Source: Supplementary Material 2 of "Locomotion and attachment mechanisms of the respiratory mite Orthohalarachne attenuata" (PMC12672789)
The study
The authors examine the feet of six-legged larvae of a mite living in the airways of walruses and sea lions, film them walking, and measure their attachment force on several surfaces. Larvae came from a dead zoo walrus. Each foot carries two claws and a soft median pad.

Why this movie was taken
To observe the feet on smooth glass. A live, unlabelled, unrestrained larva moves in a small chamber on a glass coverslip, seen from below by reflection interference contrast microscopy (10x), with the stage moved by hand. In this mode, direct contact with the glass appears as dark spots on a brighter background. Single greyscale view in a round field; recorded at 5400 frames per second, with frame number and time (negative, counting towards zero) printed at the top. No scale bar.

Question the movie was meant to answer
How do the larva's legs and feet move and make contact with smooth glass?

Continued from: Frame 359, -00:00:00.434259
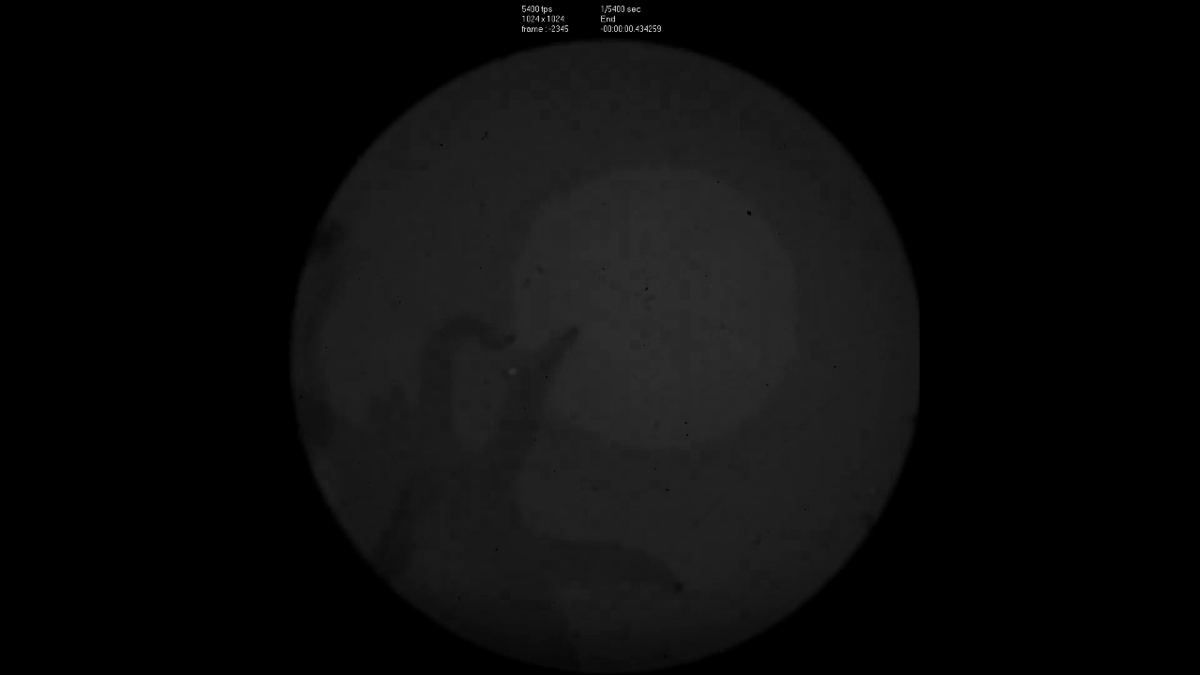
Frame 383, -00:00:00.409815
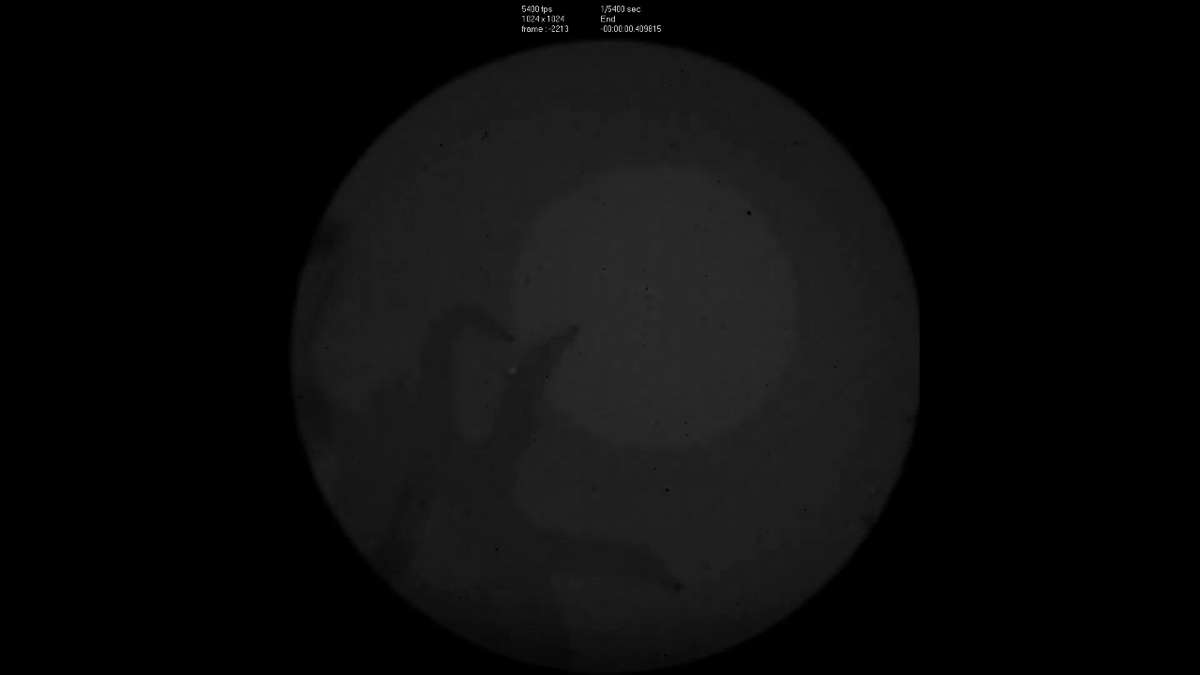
The larva keeps moving forward over three planted feet on this side, and the newly landed middle leg now seems to start taking load. Its dark tip stays fixed on the still glass for the full 24 ms while the leg behind it tilts and bows forward. The pad probably resists shear as the leg flexes and pulls.

The first leg changes most at its end. As its knee is carried farther forward, the tight terminal hook gradually opens into a smooth slope, and the dark end looks smaller, although the tip hardly moves. The terminal joint may be nearing the end of its give, with part of the foot tilting up before release. Reduced contact is only a guess at this resolution, and no detachment is visible.

The rear foot also holds its spot as the leg stretches behind the advancing body. The lobed front part moves a little farther forward. This overlap of stances would let the middle foot become loaded before the first foot lets go.

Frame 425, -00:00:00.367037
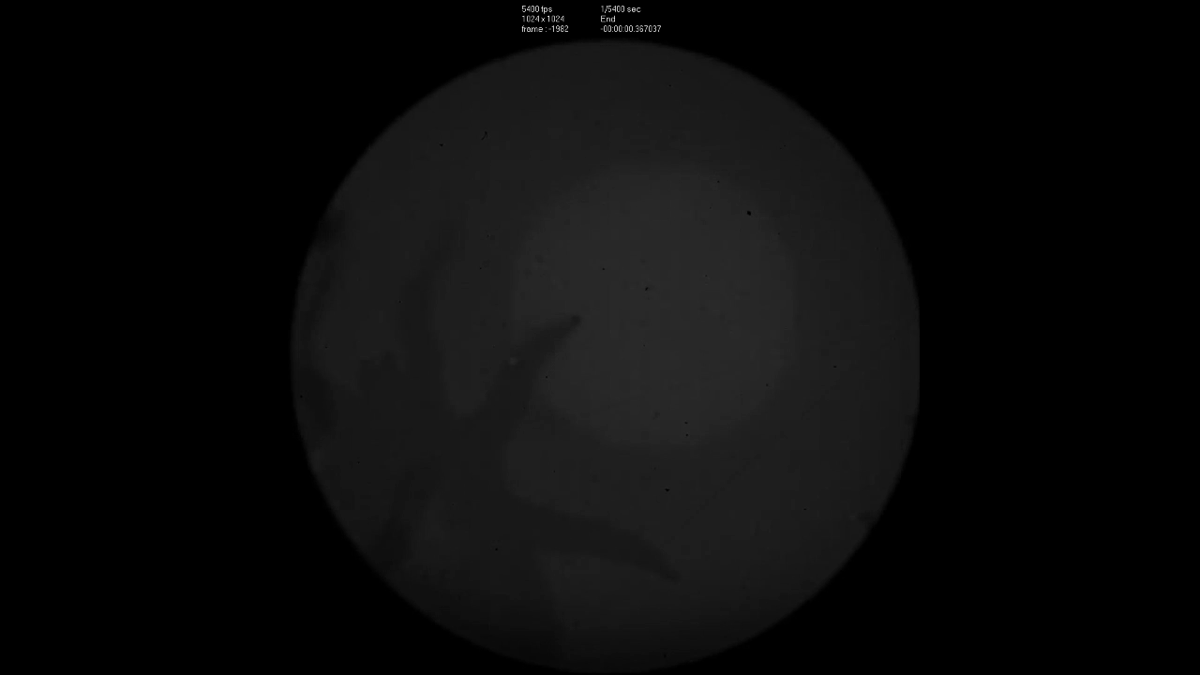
The larva releases its first foot and swings that leg forward, with the middle foot already holding behind it. The tip leaves its spot and loses its dark contact within about 6 ms. Over roughly the next 8 ms the hooked end flips open, then the leg straightens forward more gradually. The tip stays diffuse, so no landing is visible. The terminal hook opened before this release, which supports pad unloading by tilting and peeling; haemolymph pressure probably helps the extension. The lift-off comes about 50 ms after the middle foot stopped and gripped.

The middle foot keeps its dark tip and shifts only as far as the pale mark on the glass, so it is anchored while the stage drifts slightly. The many sharp specks stay fixed in the view and are probably in the optics, so the pale mark is the better guide to the glass.

The lobed front part advances beyond that drift. The rear foot follows the glass throughout, but its dark spot fades step by step over most of the interval, perhaps as the pad gradually unloads.

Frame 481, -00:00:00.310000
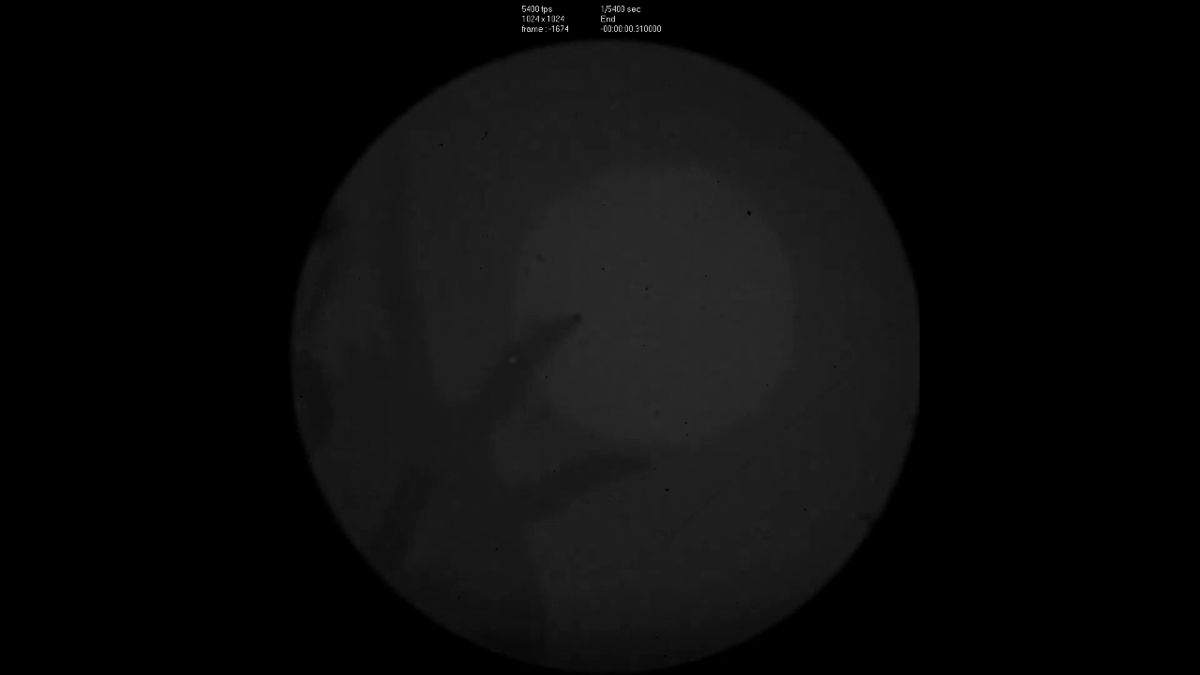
The larva now releases its rear foot and swings that leg forward, while the middle foot is the only clear anchor on this side. The rear tip holds nearly steady for about 20 ms as its dark spot stays faded, which fits my idea of unloading. It then sweeps forward at a fairly even pace, without a new contact spot, toward the middle foot. It may be heading for that foothold, but it is still well short.

The middle foot keeps its compact dark tip beside the unmoving pale mark, so its pad probably resists shear as the body advances. The leg increasingly bends behind the tip, as the first leg did when pulling. The first leg straightens and reaches farther ahead, still diffuse and apparently airborne.

First and rear legs therefore swing together while the middle leg stands, the reverse of the earlier phase. This fits a tripod-like gait, but their lift-offs were staggered by roughly 55 ms, and contacts on the other side remain unclear.

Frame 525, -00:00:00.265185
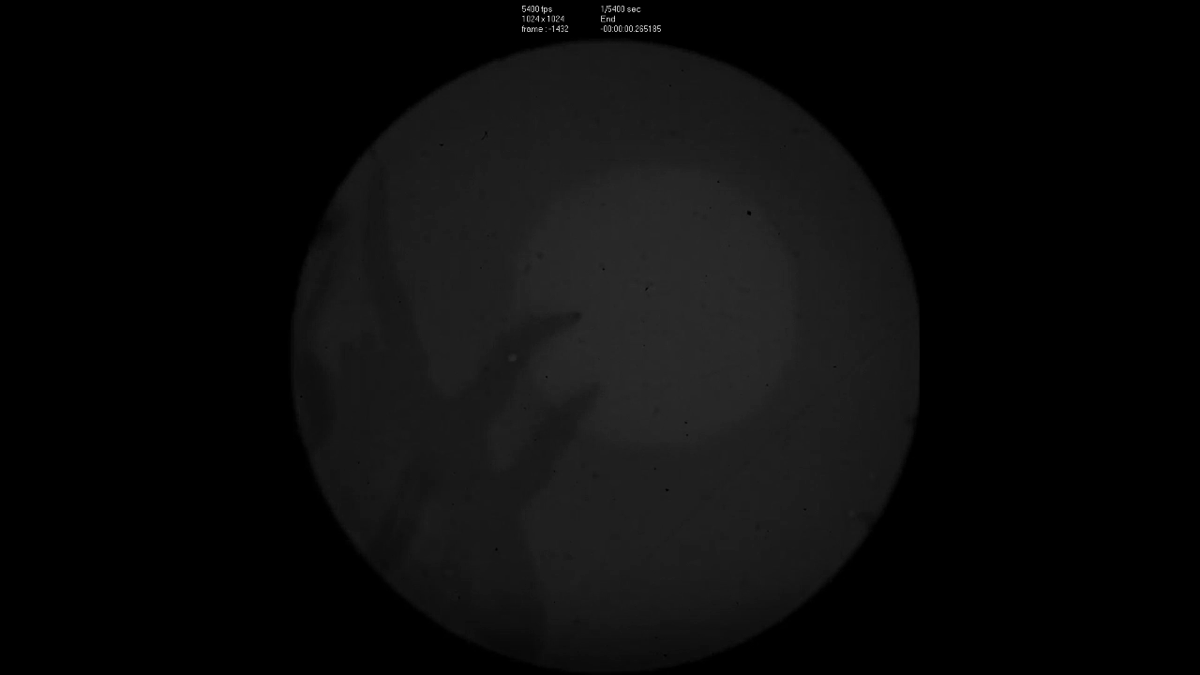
The larva keeps pulling over its middle foot while the rear leg swings up behind it. Over about 45 ms the middle foot's dark tip shifts only as far as the pale mark on the glass, so the pad still holds. The leg arches forward and its outer part turns sideways, recalling the hook in the first leg during its pull, so a yielding terminal joint probably lets the leg rotate without peeling the pad.

The rear tip sweeps forward and inward, closing slightly more than half its gap to the middle foot and perhaps slowing near the end. It shows no contact spot and has now been airborne for roughly 80 ms, about as long as the middle leg's swing. Its path still fits an approach to the middle foothold, but reuse is not shown.

The first leg swings inward, toward the lobed front part, and its outline becomes clearer. It may be descending toward the glass, but no compact contact spot appears. The lobed part advances slightly.

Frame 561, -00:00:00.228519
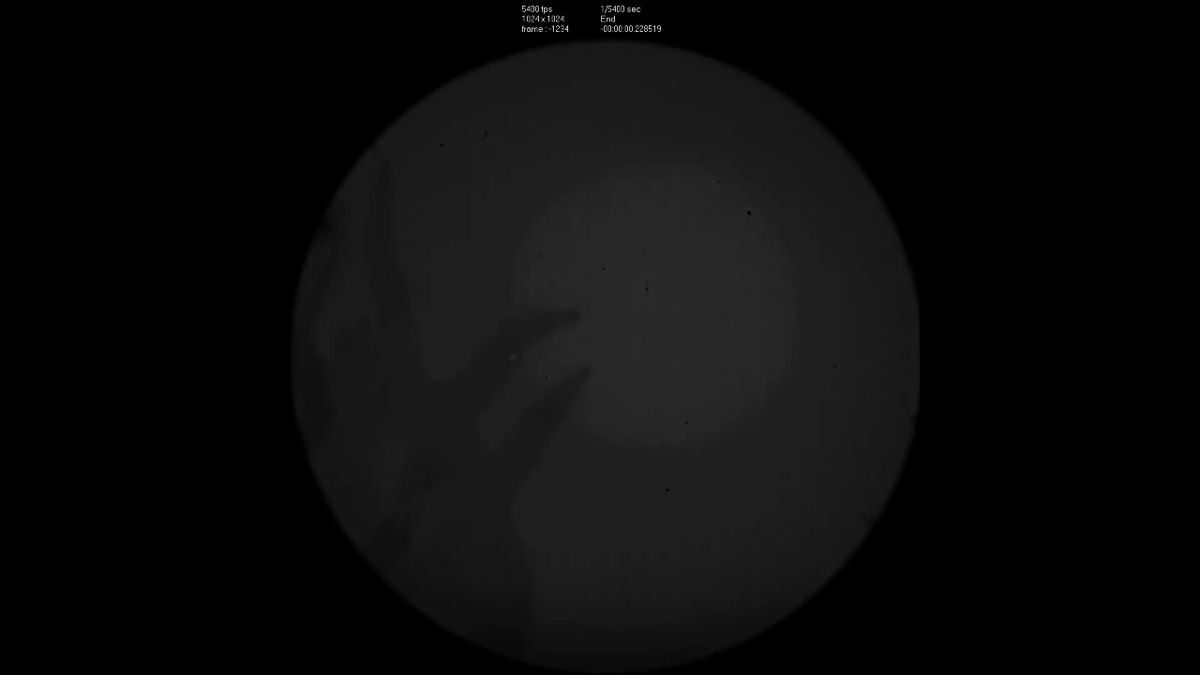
The larva brings its rear foot down, ending the swing, and returns to shared stance on this side. The rear tip brakes over about 15 ms, then stays put beside the still pale mark for the remaining 20 ms or so, as its diffuse end sharpens; a contact spot darker than the leg itself is not yet distinct. As with the middle foot's earlier landing, the foot stops before it darkens, with no visible skid, so the leg is probably lowered gently and the soft pad settles afterwards. The swing lasted roughly 95-100 ms. This foot stops well short of the middle foot, so the foothold reuse I anticipated does not happen here.

The middle foot holds its spot as its leg arches farther forward, so it keeps anchoring the pull while the lobed front part and body edge advance. The first leg's tip, at the field edge, makes only a small inward shift, then nearly stops and sharpens. It has probably touched down, though it too lacks a distinct contact spot.

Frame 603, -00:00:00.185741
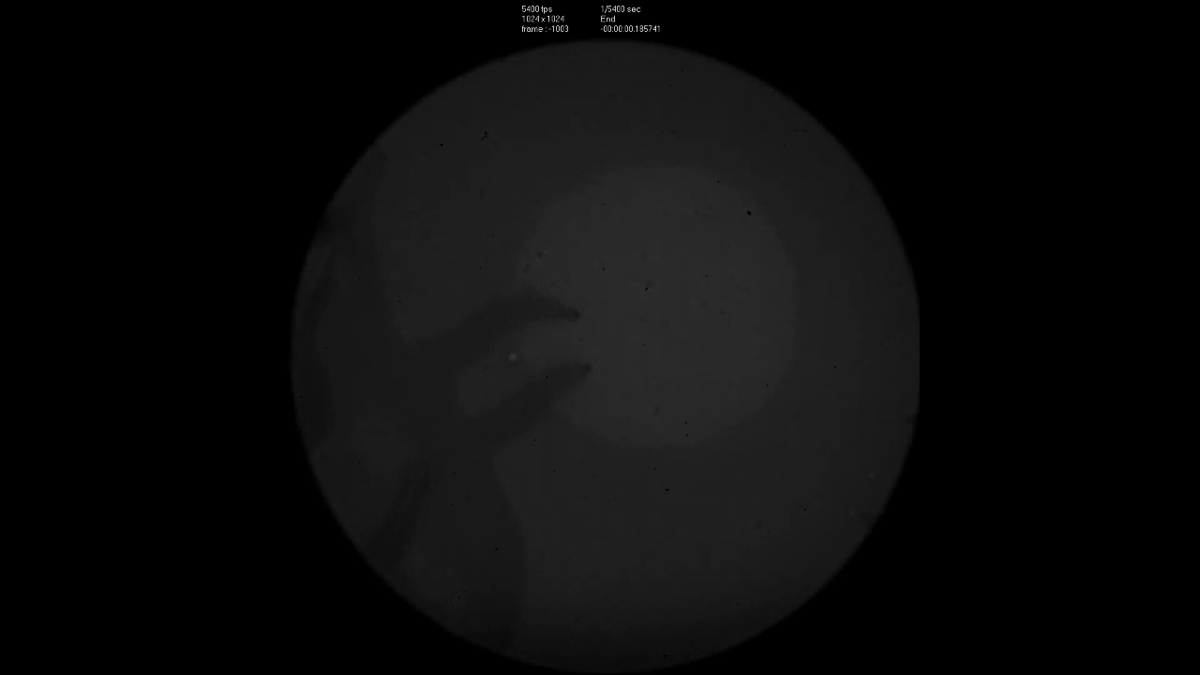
The larva is pulling its body forward over two planted feet on this side, with no visible step by either. Over about 43 ms the middle and rear dark tips stay beside the unmoving pale mark on the glass, moving no more than a pixel or two, while both leg bases and the gap between first and middle legs advance smoothly. The rear foot now gains its contact spot: it emerges within the first 10 ms and keeps darkening, although the tip had already stopped some 20 ms before the interval began. Pad contact therefore seems to grow as the leg takes up load. In stick-insect heel pads, contact area also rises with load [PMC3973371]; here load is not measured, and claws could contribute.

The middle leg's knee is carried past its foot, so the outer part now slopes back to the tip, the posture the first leg showed in late stance. The rear leg tilts from steep to shallow as its base moves up, and probably shares the pull at this stage rather than pushing.

The first leg's end stays near the same place at the field edge while its shaft bows outward toward it, which fits stance, but its contact remains unproven. The narrow bar seen through the body keeps its place on the glass as the body passes over it, so it is not a leg.

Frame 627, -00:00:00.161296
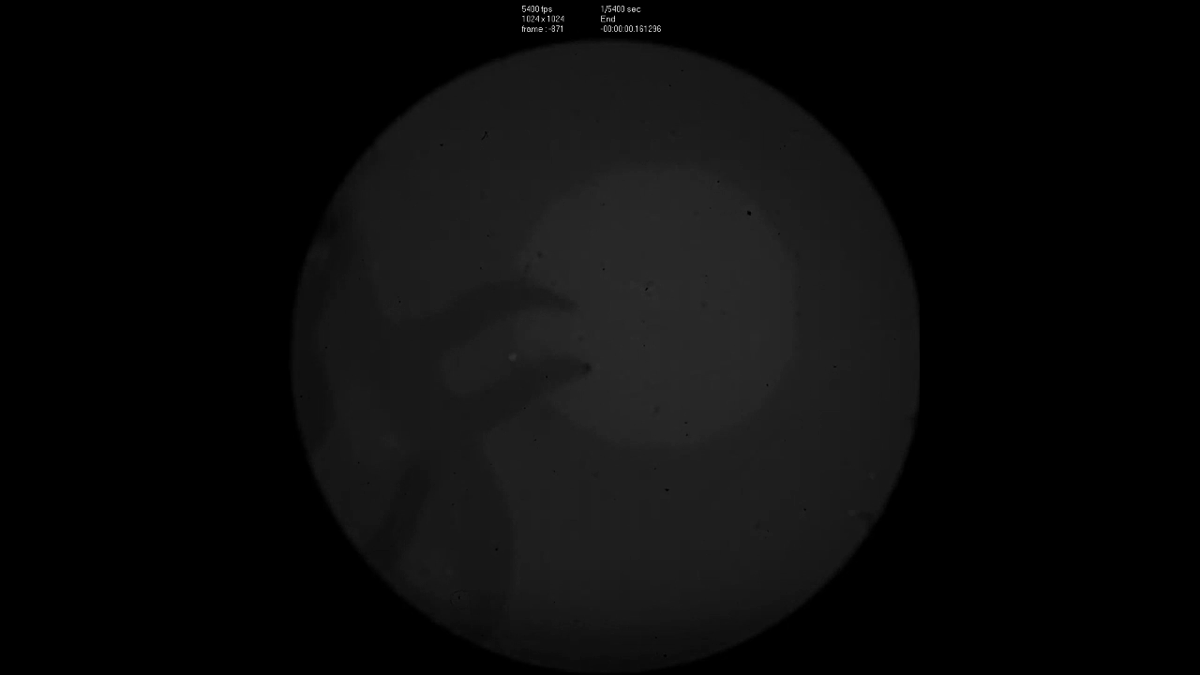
The larva releases its middle foot while the rear foot behind it keeps the hold. For about 18 ms the middle pad keeps its dark spot beside the unmoving pale mark while its leg base advances. The spot then fades, and in the last 4 ms the tip shifts forward and turns diffuse: the pad has probably peeled off and begun its swing. The leg had already passed over its foot, so its pull was probably becoming less effective.

The rear foot stays fixed with a distinct dark spot as its leg bends and its outer part turns sideways, the yielding posture seen in the other legs.

This foot left its previous hold about 380 ms ago and swung for roughly 80-85 ms, so it spends close to four-fifths of a step attached. Three times now a foot has lifted only after the one behind it was down, with delays of about 10-20, 50 and 85 ms. In walking stick insects a leg is held in stance while its rear neighbour swings, and the rear leg's touchdown unloads it and promotes lift-off [PMC5740276]; similar coordination is plausible here.

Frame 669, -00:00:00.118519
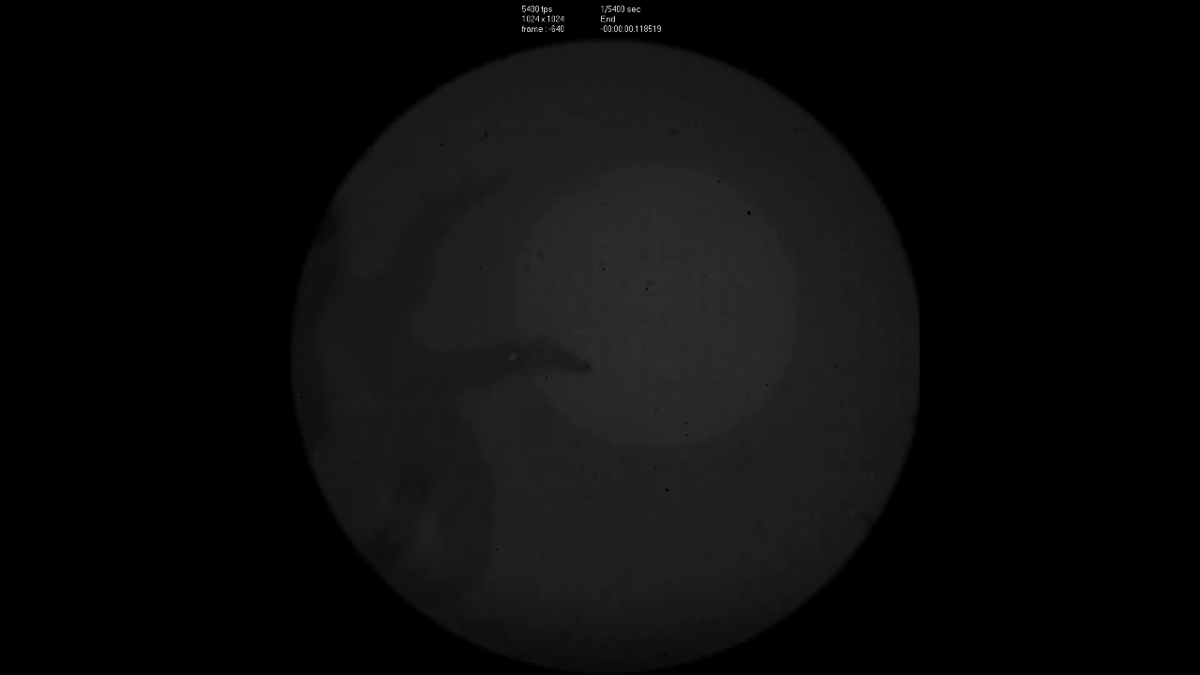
The larva swings its middle leg forward while the rear foot is the only clear anchor on this side. Over about 43 ms the middle tip travels well ahead of its old foothold, slowly for the first 14 ms or so, then faster and fairly evenly. It stays diffuse with no braking or dark spot, so the pad is probably still airborne. As the leg base moves forward, the joints unfold and the leg points steeply ahead, perhaps helped by haemolymph pressure.

The rear foot keeps its dark tip beside the still pale mark as the leg base advances. Its outer part now slopes back to the foot, the posture the middle leg showed late in stance, so this pad is probably resisting substantial shear. The body's rounded hind margin comes into view and moves forward, confirming real progress.

The middle leg again swings over a planted rear foot, as in the previous step. The first leg lies at the field edge, so tripod support remains unproven. The bar beneath the body seems to shorten and change shape only because brighter patches of the advancing body pass across it; it does not show an opposite leg moving.

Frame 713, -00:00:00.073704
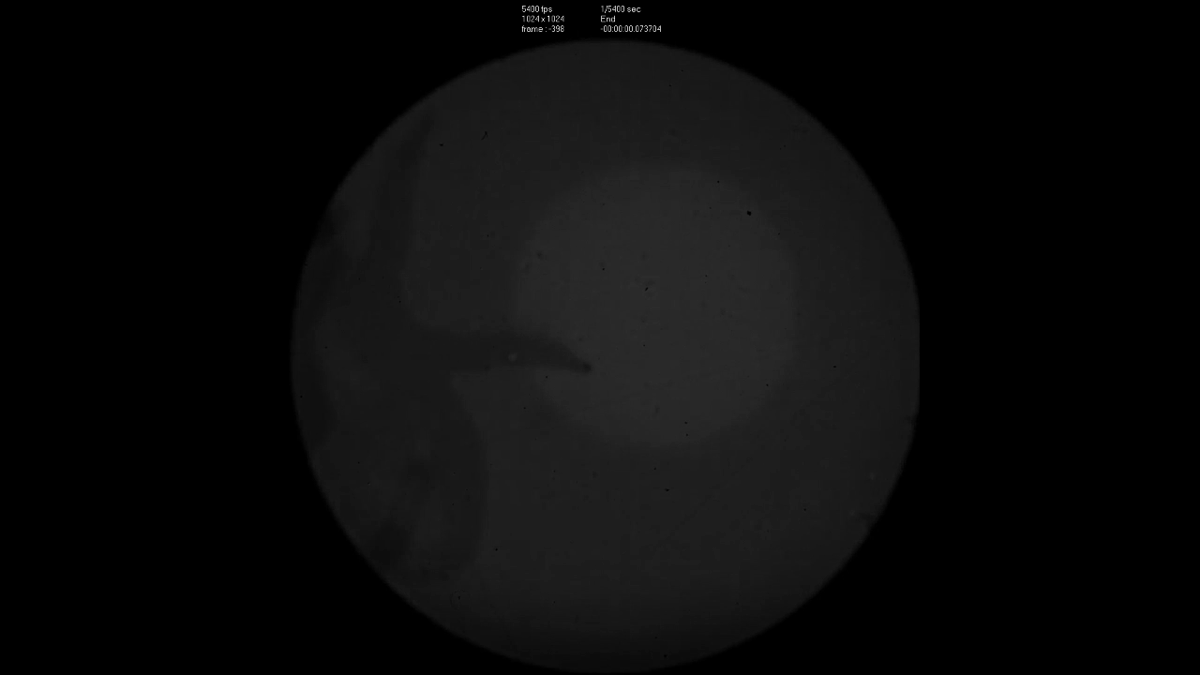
The larva carries its middle leg into the later part of its swing while the rear foot behind it stays anchored. Over about 45 ms the middle tip sweeps forward and inward until the leg points almost straight ahead. Most of this travel comes in the first 25-30 ms, then it slows. That resembles the braking before earlier landings, but the tip stays diffuse with no contact spot, so touchdown is unproven. The foot has been off its old hold for roughly 90 ms, compared with about 75 ms in its previous swing. This step may be longer, or a contact at the dim field edge may be too faint to see.

The rear foot keeps its compact dark tip beside the unmoving pale mark, after roughly 170 ms of stance. Its leg base and the body's hind margin move forward, and the shaft arches more strongly toward the fixed tip. The pad thus resists shear without visible slip as the leg flexes, with the terminal joint probably yielding. No sign of unloading appears yet, which fits a rear foot holding until the middle one lands.

